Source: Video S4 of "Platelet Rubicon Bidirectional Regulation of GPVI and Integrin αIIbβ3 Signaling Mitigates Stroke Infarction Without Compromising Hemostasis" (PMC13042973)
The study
The authors made mice lacking Rubicon, a cytoplasmic protein known as a regulator of autophagy, only in megakaryocytes and platelets (Rubcn f/f PF4-Cre+). They test what it does in platelet activation, bleeding, thrombosis and stroke.

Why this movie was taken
It is part of an in vitro flow assay comparing control and Rubicon-deficient blood at low and high shear. Here heparinised whole blood from a Rubcn f/f PF4-Cre+ mouse, labelled with the fluorescent dye mepacrine to show platelets (bright on dark), is perfused through a microfluidic channel coated with fibrillar collagen at low shear (300 s-1) for 5 min. Single panel, greyscale, inverted fluorescence microscope, 20x objective. The matching control is a separate movie (Video S3). No clock or scale bar is visible in the frames supplied; frame interval, exact time span of the movie and flow direction are not stated.

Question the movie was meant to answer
How does fluorescent platelet material on the collagen surface change over time during low-shear flow, in amount, area covered, shape and position?

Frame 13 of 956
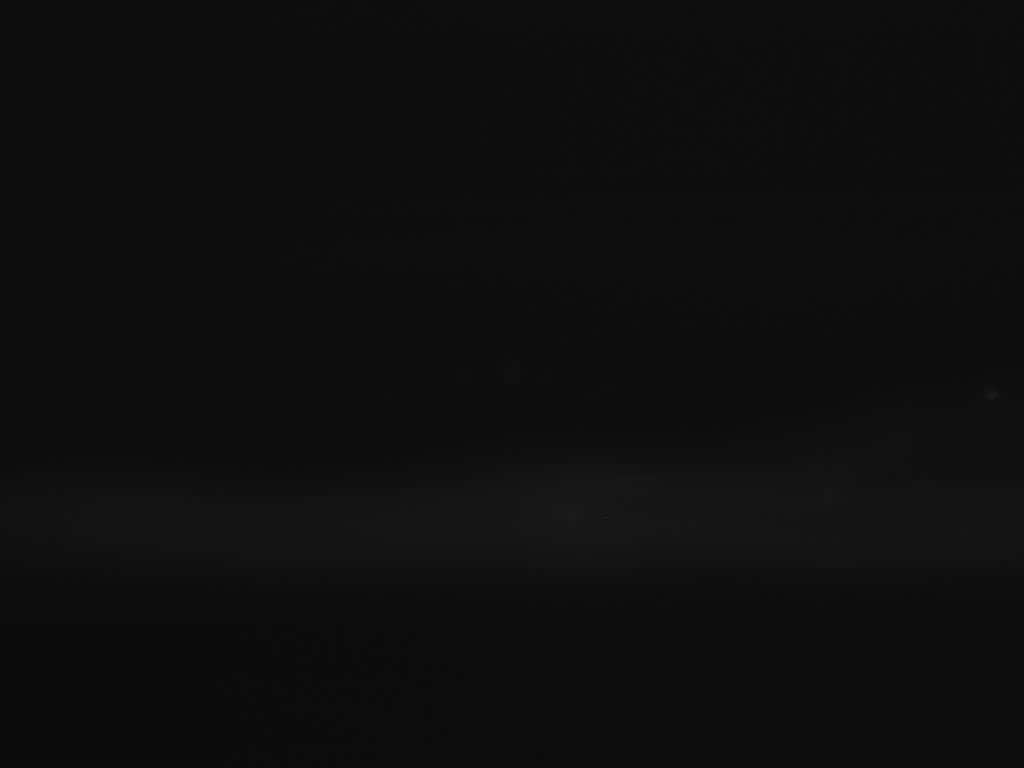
This is a thrombus-forming system reduced to its essentials: flowing mouse blood, platelets and a fibrillar collagen surface standing in for exposed vessel wall. From other work, platelets attach through GPIb on collagen-bound von Willebrand factor and through integrin α2β1, while GPVI reads the collagen and triggers calcium signalling and granule release. Released ADP and thromboxane then activate αIIbβ3, which links arriving platelets into aggregates. At 300 s-1, direct collagen binding should matter more, and GPIb capture less, than at arterial shear. Heparin suppresses thrombin, so growth should depend mainly on platelet adhesion and secretion rather than fibrin. Mepacrine concentrates in dense granules, so its signal tracks platelets, though leukocytes also take it up and secretion can release it. The experiment asks whether platelets lacking Rubicon carry out these steps differently, which only comparison with the control can show.

At present labelled blood is just reaching a bare collagen surface. The channel stays dark until a broad, hazy band lights up along one side, with no resolved cells or aggregate edges, so blood is probably entering there first and I would not count the band as adhesion. One blurred brighter spot inside it could be a first deposit out of focus. The few faint points elsewhere were already there before any blood arrived, so they are probably debris or fluorescent coating rather than platelets.

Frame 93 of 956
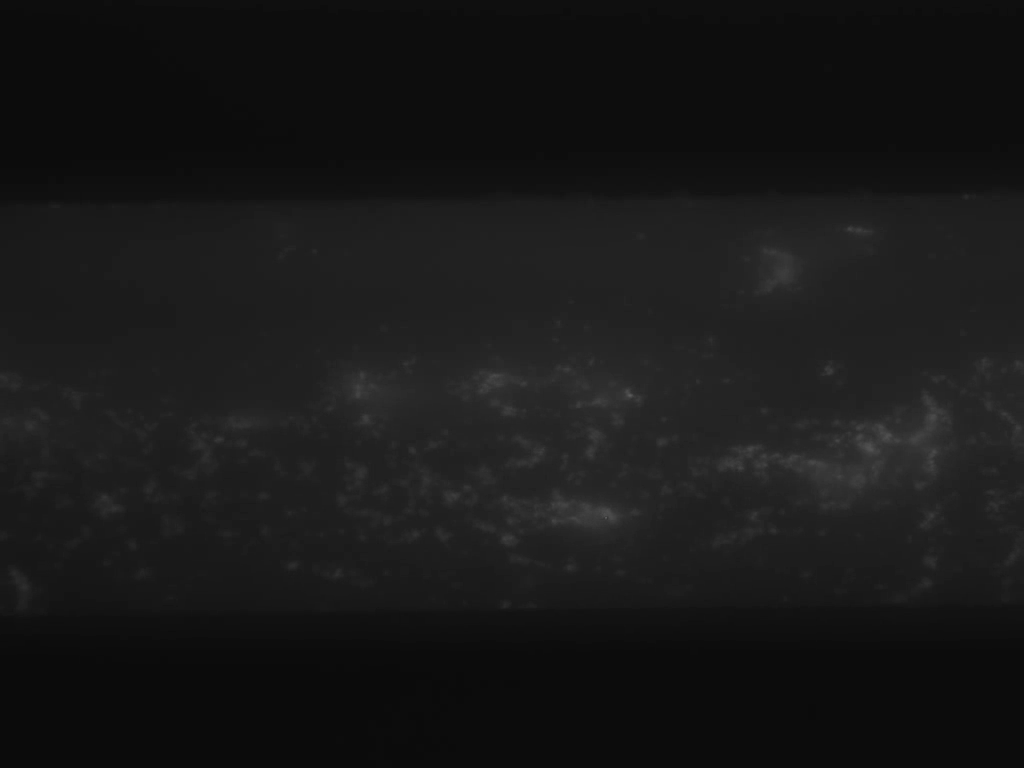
Blood has filled the channel and platelets have been captured in large numbers, so the deposit is passing from single adhesion to early aggregation. Fluorescent blood spreads from the side it entered within about ten frames, closing a dark seam that is probably leftover buffer. Blurred bright patches show almost at once at the sites of the later clumps, and as focus sharpens hundreds of mepacrine-bright specks and small clumps resolve on that side, many joined into short chains. Because these sites were dark before blood arrived, the patches are probably platelets caught within seconds rather than fluorescent collagen. A few are brighter with a soft halo, which suggests platelets stacking above the focal plane. Collagen-bound platelets are probably activating through GPVI, and released ADP and thromboxane would let αIIbβ3 recruit passing cells, so growth favours sites already occupied.

The other side stays nearly bare apart from one compact aggregate and a few small deposits. It received blood only moments later and its walls see similar shear, so patchy collagen fibres probably explain this better. The even glow filling the lumen between sharp walls fits labelled blood and free dye, and is not adhesion.

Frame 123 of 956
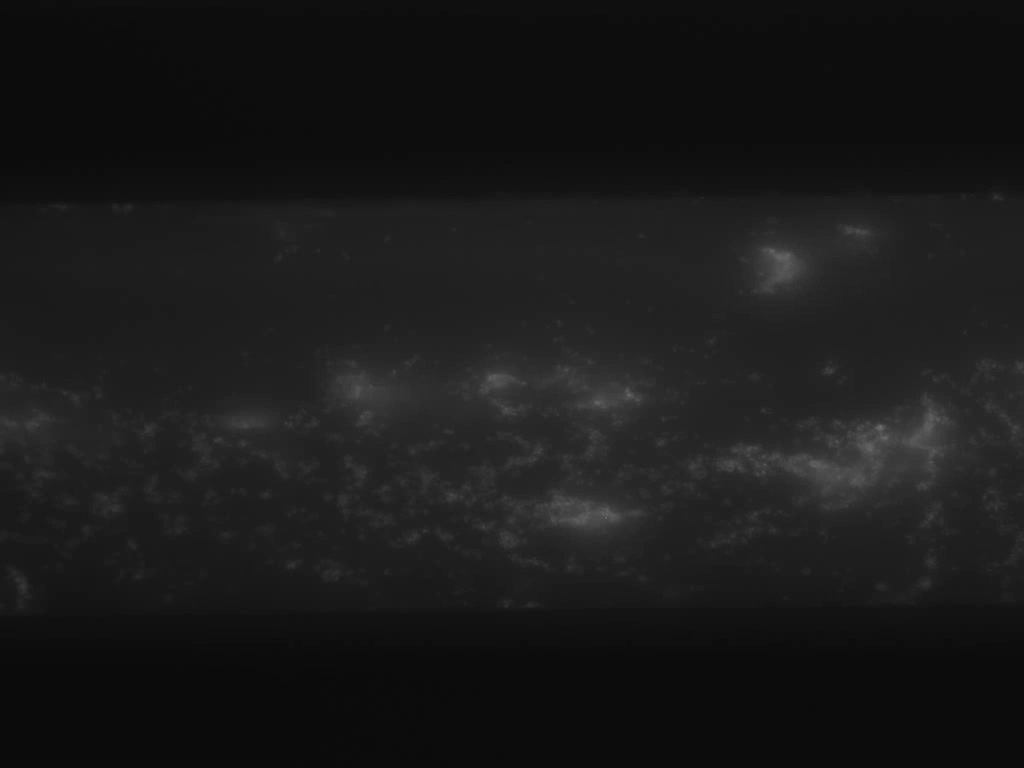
Platelets are building up the existing aggregates faster than they spread over the collagen, though capture on bare collagen has not stopped. The large irregular cluster, the spindle-shaped clump near midchannel and the compact aggregate on the sparse side all brighten gradually and gain wider halos while staying in place. The lumen glow hardly rises with them, so general dye loading or brighter illumination is an unlikely cause. Passing platelets are probably stacking onto activated ones through αIIbβ3-bound fibrinogen, with ADP and thromboxane most concentrated where platelets are packed. A small focus shift or tighter packing could contribute.

Between the aggregates most specks stay where they were, and roughly one small deposit in seven is newly attached while very few are lost. The single platelets that fail to grow suggest that collagen attachment alone is not enough, and that local agonist has to build up. The sparse side gains only a few faint points, consistent with limited collagen there. The spindle-shaped clump lengthens slightly along the channel axis, as flow-guided growth would predict. No aggregate visibly detaches, so bonds are holding at this shear.

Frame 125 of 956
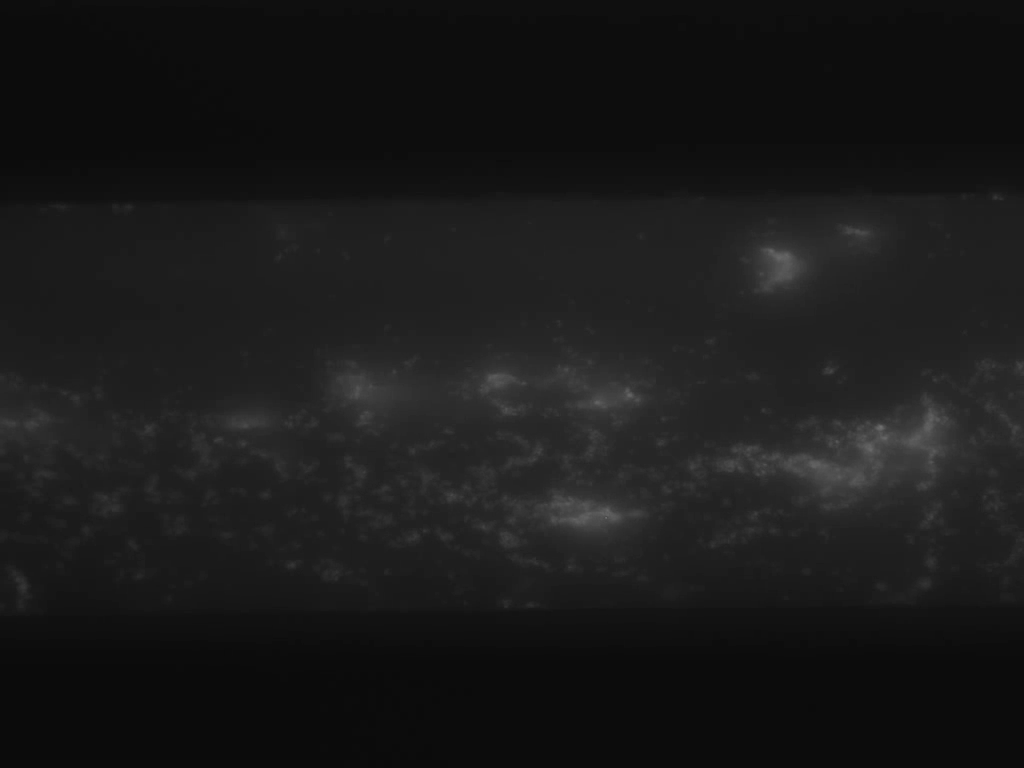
The platelet deposit did not visibly change over these two frames. The large cluster, the spindle-shaped clump with its thin tail and the compact aggregate on the sparse side keep their outlines and internal bright points, and the scattered single platelets between them stay where they were.

This tells us that the attached platelets hold their positions against the flow from one frame to the next, with no rolling, detachment or sudden arrival of a preformed clump. The earlier brightening therefore probably comes from many small additions, each too small to see over so short an interval. If the movie spans the whole 5 min evenly, two frames would be well under a second, so this stillness does not mean that growth has stopped. It also says nothing yet about the effect of losing Rubicon.

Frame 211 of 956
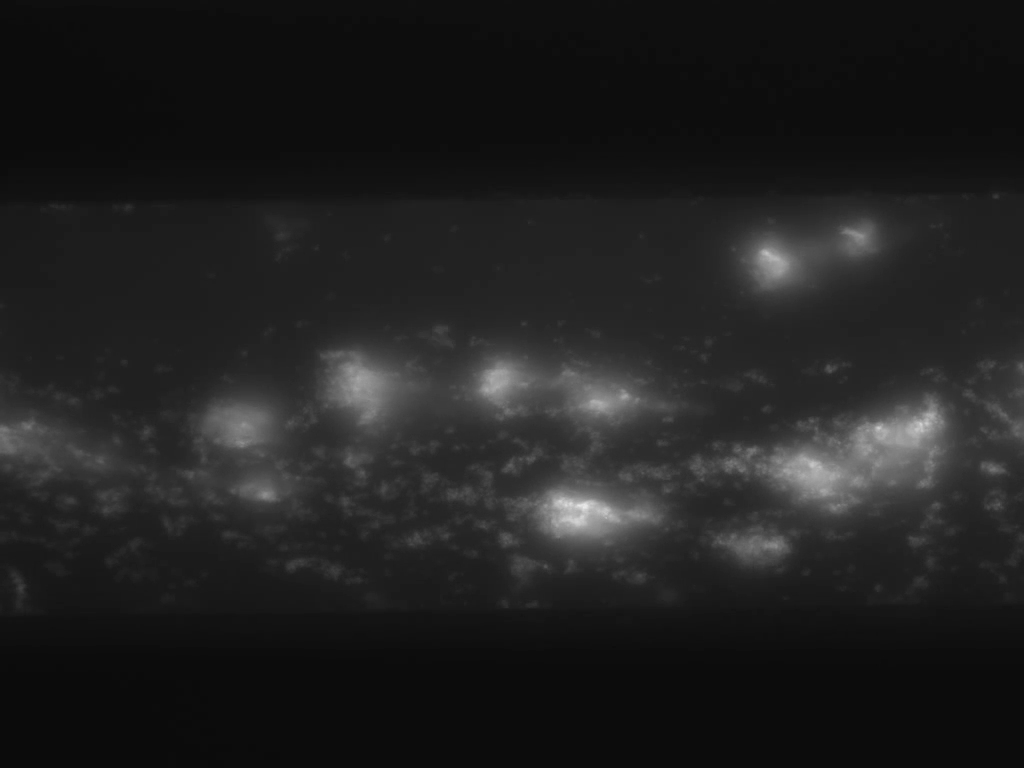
Platelet aggregation now dominates over new adhesion: a few sites become thick thrombi while much of the collagen between them keeps only single platelets and small chains. The large cluster, the spindle-shaped clump and the midchannel aggregates brighten steadily in place with widening halos, while the lumen glow rises far less. Platelets are therefore probably stacking upward out of focus, through secreted ADP, thromboxane and αIIbβ3 bridges.

Some weak deposits also cross into rapid growth. On the sparse side, the thin streak beside the compact aggregate becomes a rounded clump. This refines my earlier view: small deposits were not all stalled, and some were probably still building up local agonist.

Late in the interval, one loose aggregate beside the large cluster gives way. In a second or less (if the movie spans 5 min evenly), most of the patch jumps toward the tail side and a little sideways by about half its own length, while a thin strand marks where its other end stays attached. It is then held as a denser oval. Drag probably broke the weaker collagen or platelet bonds and a remaining tether or new contacts arrested it, so this is a partial detachment rather than contraction in place.

That jump, and the tails several thrombi trail the same way, point to the tail side as downstream, where slower flow favours capture. No large aggregate visibly leaves the field.

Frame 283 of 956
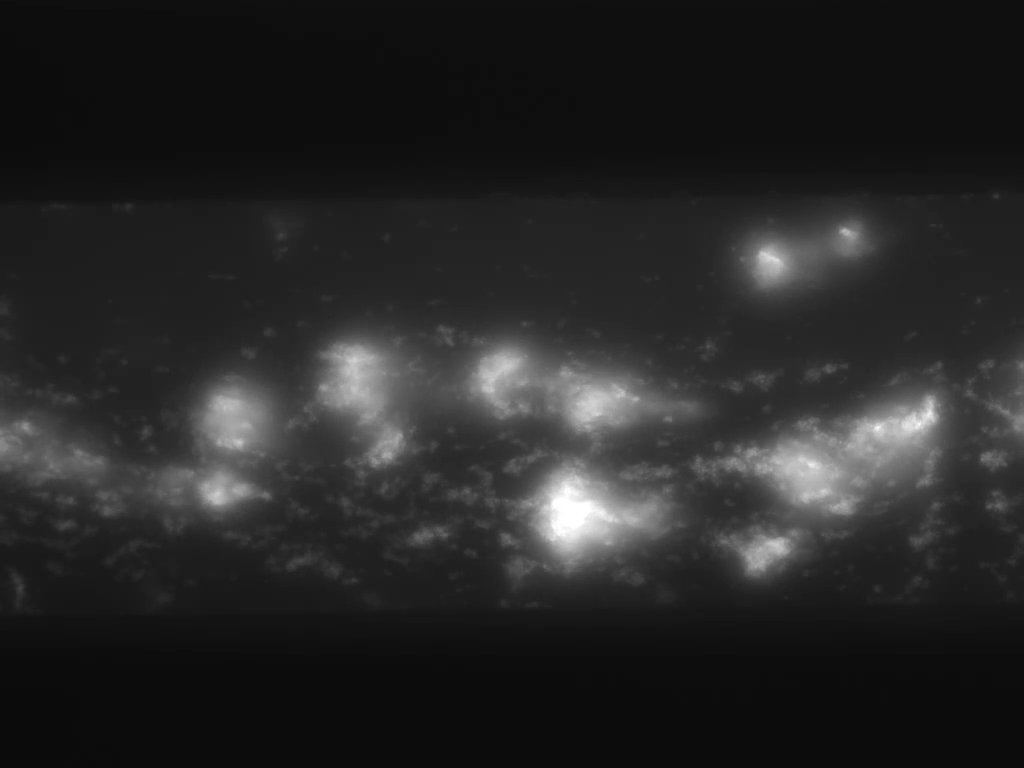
Thrombus growth becomes more uneven, with the spindle-shaped thrombus pulling far ahead: its head brightens until detail is lost and it thickens across the channel, becoming more rounded. Its neighbours gain more slowly, and many single platelets between them barely change. This fits self-reinforcing recruitment, in which a protruding thrombus meets more passing platelets and probably holds more ADP and thromboxane.

Platelets also build a new aggregate beside the broad midchannel thrombus, where a faint patch thickens gradually in place, so some collagen-bound sites are still entering aggregation. Growth of the spindle, and of a smaller clump whose bright centre shifts along the channel, favours the end opposite the tails. Since the slipped patch marks the tail side as downstream, platelets are probably adding mainly to the upstream face, so my earlier emphasis on capture in sheltered wakes was too strong.

On the sparse side, the smaller aggregate tightens to a brighter point while its centre edges upstream, and both aggregates there gain more slowly than before. Contraction together with a slower supply of platelets could explain this; no detached fragment is visible.

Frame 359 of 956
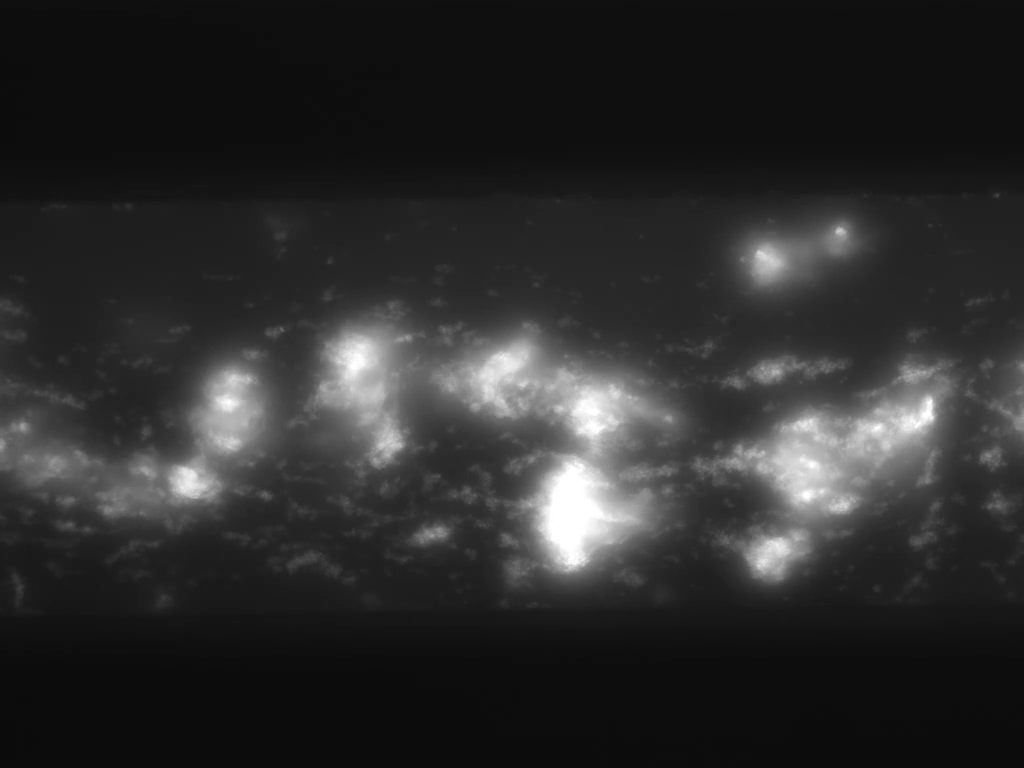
Platelet thrombi are now broadening across the channel and starting to merge. The spindle-shaped thrombus grows into a tall oval set crosswise, while its tail shortens slightly. The rounded thrombus nearer the opposite end of the field also stretches crosswise. With the tail side probably downstream, passing platelets are likely being captured on upstream faces and flanks, where these masses project into the flow, through αIIbβ3 bridging.

Platelets also fill the gap between the two midchannel thrombi until they are nearly continuous, and a thin, faint link appears toward the oval. Retained ADP and thromboxane in these narrow gaps could favour joining, though overlapping out-of-focus glow exaggerates contact.

The small clump's bright centre moves steadily away from the tail side as its older edge fades. Upstream addition combined with contraction, dye release or slow sliding could explain this.

Adhesion continues alongside: small chains thicken, and new specks appear along the border of the formerly bare area, where the count of resolved deposits rises by about half.

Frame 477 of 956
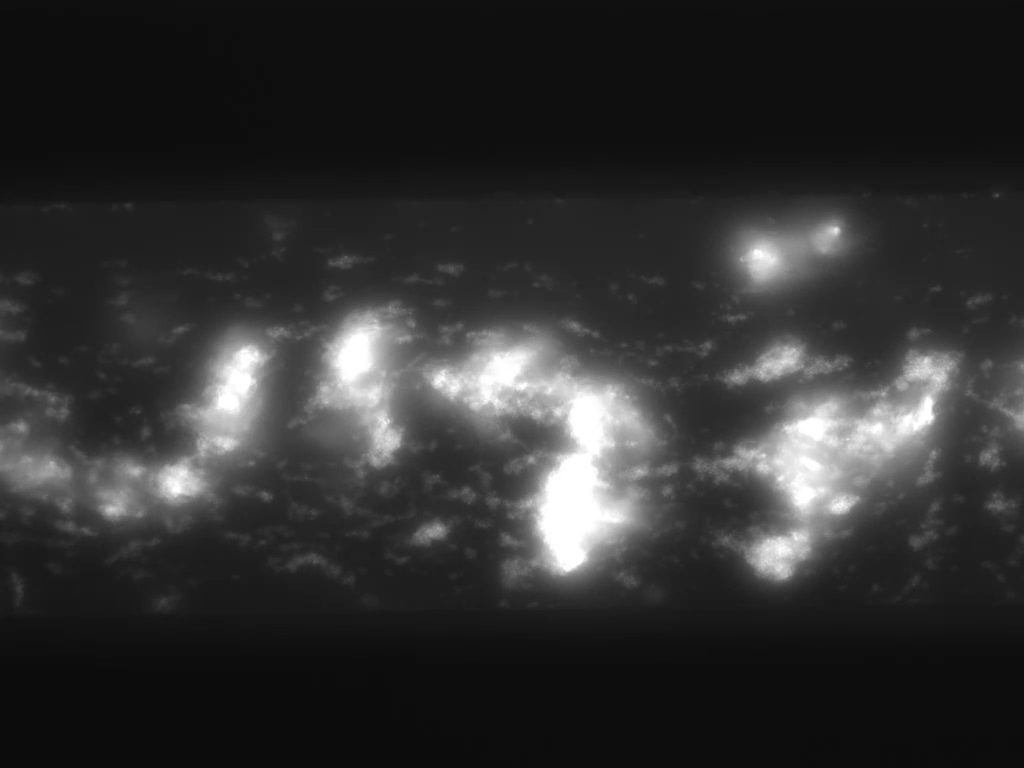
Neighbouring platelet thrombi have joined into a larger mass. The faint link between the saturated oval thrombus and the midchannel thrombus thickens and brightens steadily into a broad bridge, more than halo overlap would readily explain. Platelets are probably filling the gap through αIIbβ3 bridging, helped by retained ADP and thromboxane.

The midchannel thrombus also extends a grainy tip away from the tail side, supporting upstream capture if the tails point downstream. The tall thrombus near the upstream end, however, brightens and becomes slanted, its outer end leaning toward the tail side. Flow drag, uneven addition or contraction could do this, so upstream growth is not the whole story. The small clump's centre continues its slow shift the other way, while platelets build a second focus beside it.

Adhesion spreads as well: short platelet streaks along the flow axis strengthen on the formerly bare side, and a flat streak beside the large cluster swells into an aggregate. No large fragment visibly detaches.

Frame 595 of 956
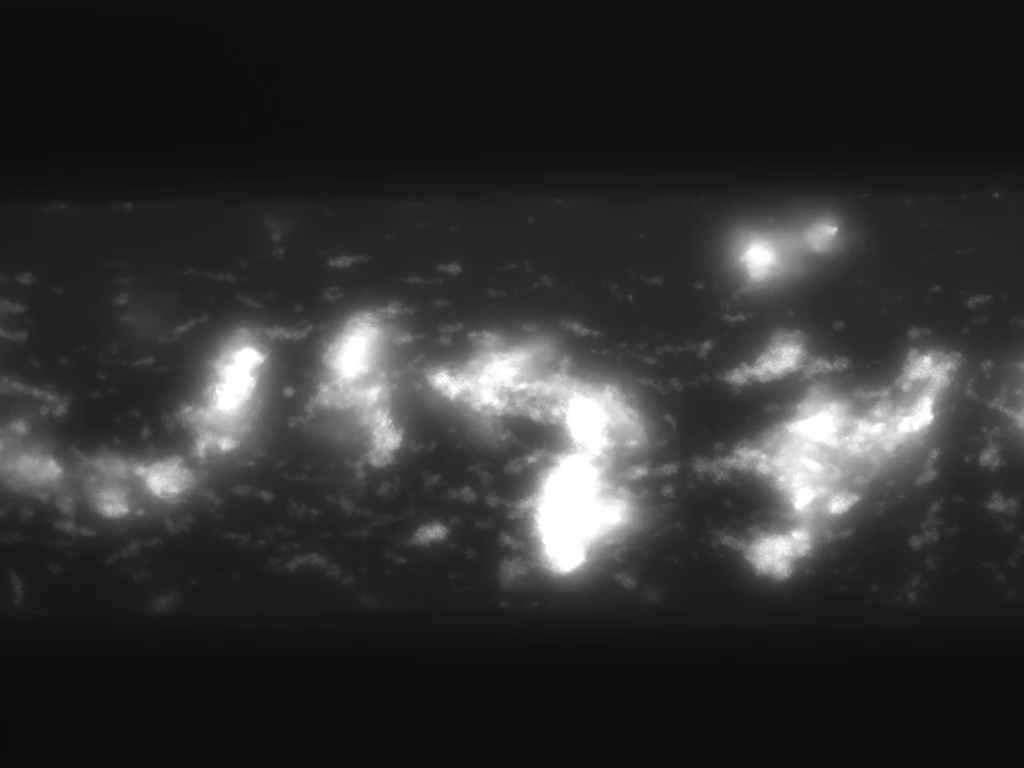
Platelet accumulation across the field stops rising and gives way to redistribution among the thrombi. The channel's summed signal peaks just after the interval opens and ends slightly lower, even in areas that never saturate, and new small deposits become rare: about 40 appear, against about 160 in the previous, equally long interval. Free collagen sites or local agonist may be running out, or platelet gain may now be matched by loss. Bleaching and dye release during secretion could also contribute, since small deposits that stay put dim by roughly a tenth.

A few masses still build. The oval thrombus and its bridge to the midchannel mass become a more continuous saturated body, with some of the gain on the tail-side flank, and the larger sparse-side aggregate condenses and brightens while its neighbour hardly changes. The slanted thrombus's separate bright points merge into one dense core although its total signal does not grow. Stacking through αIIbβ3 and contraction that closes gaps could both act here, and saturation hides the balance between them.

The small clump keeps moving away from the tail side, but it also becomes rounder and dimmer. This makes simple upstream addition a weaker explanation; tightening, slow sliding or dye loss may contribute.

Late in the interval, a round, faint cell arrives beside the slanted thrombus, makes one small step across the channel and then holds. It could be a mepacrine-labelled leukocyte, but without a specific marker this is a guess. No large fragment visibly detaches.

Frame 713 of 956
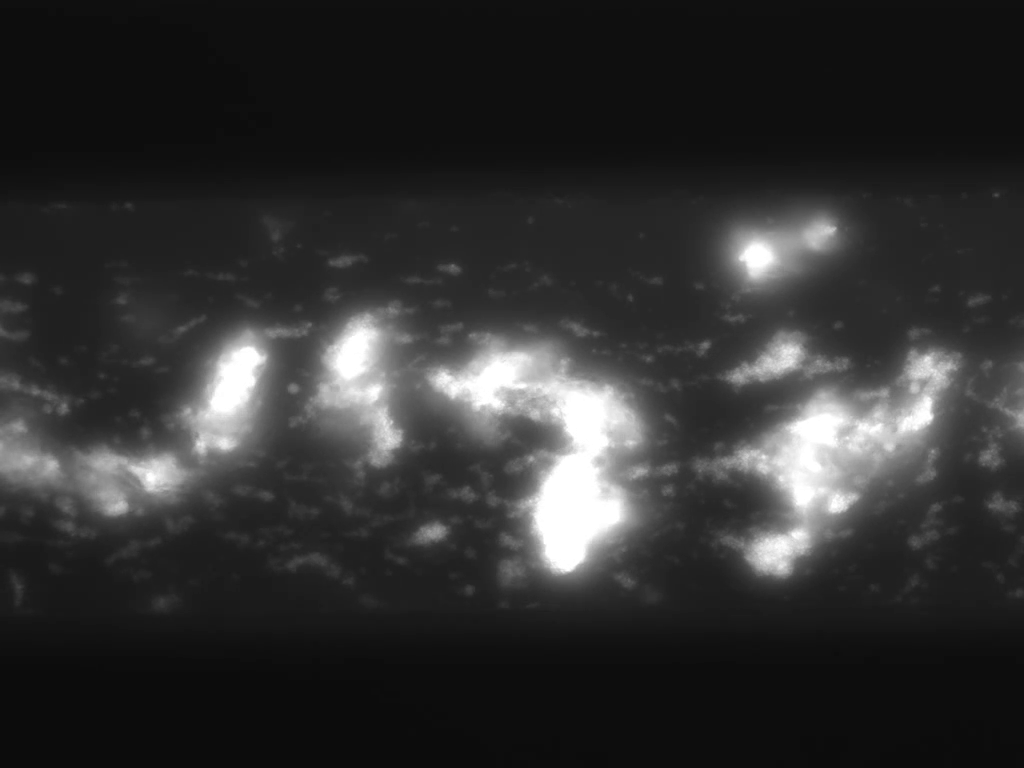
Platelets add modestly to the established thrombi, while the weakest mass is being remodelled along the flow. The oval thrombus and its bridge now form a wider saturated body, and the large cluster and slanted thrombus gain brighter cores, but the field as a whole gains only about 2%. Footprints hardly grow and almost no new small deposits appear, so αIIbβ3-mediated stacking probably outweighs new adhesion.

Near the upstream end, the paired clumps lose their separate rounded foci. The gap between them fills, and the downstream clump gradually becomes streaked and stretches toward the slanted thrombus. This suggests a loosely packed shell yielding to drag, although new platelets joining its downstream edge could look similar. No large fragment visibly breaks away, so bonds appear to rearrange without releasing the mass.

A second round cell crosses the field. After a quick jump it glides toward the tail side for several of its own diameters, touches the edge of the streak-shaped aggregate beside the large cluster and is gone within a few frames. Its path supports the tail side being downstream, and such slow transit fits a leukocyte bonding briefly to the surface, although it carries no marker. The first round cell, beside the slanted thrombus, holds for a while and then creeps slightly the same way; slow crawling or slippage under flow are both possible.

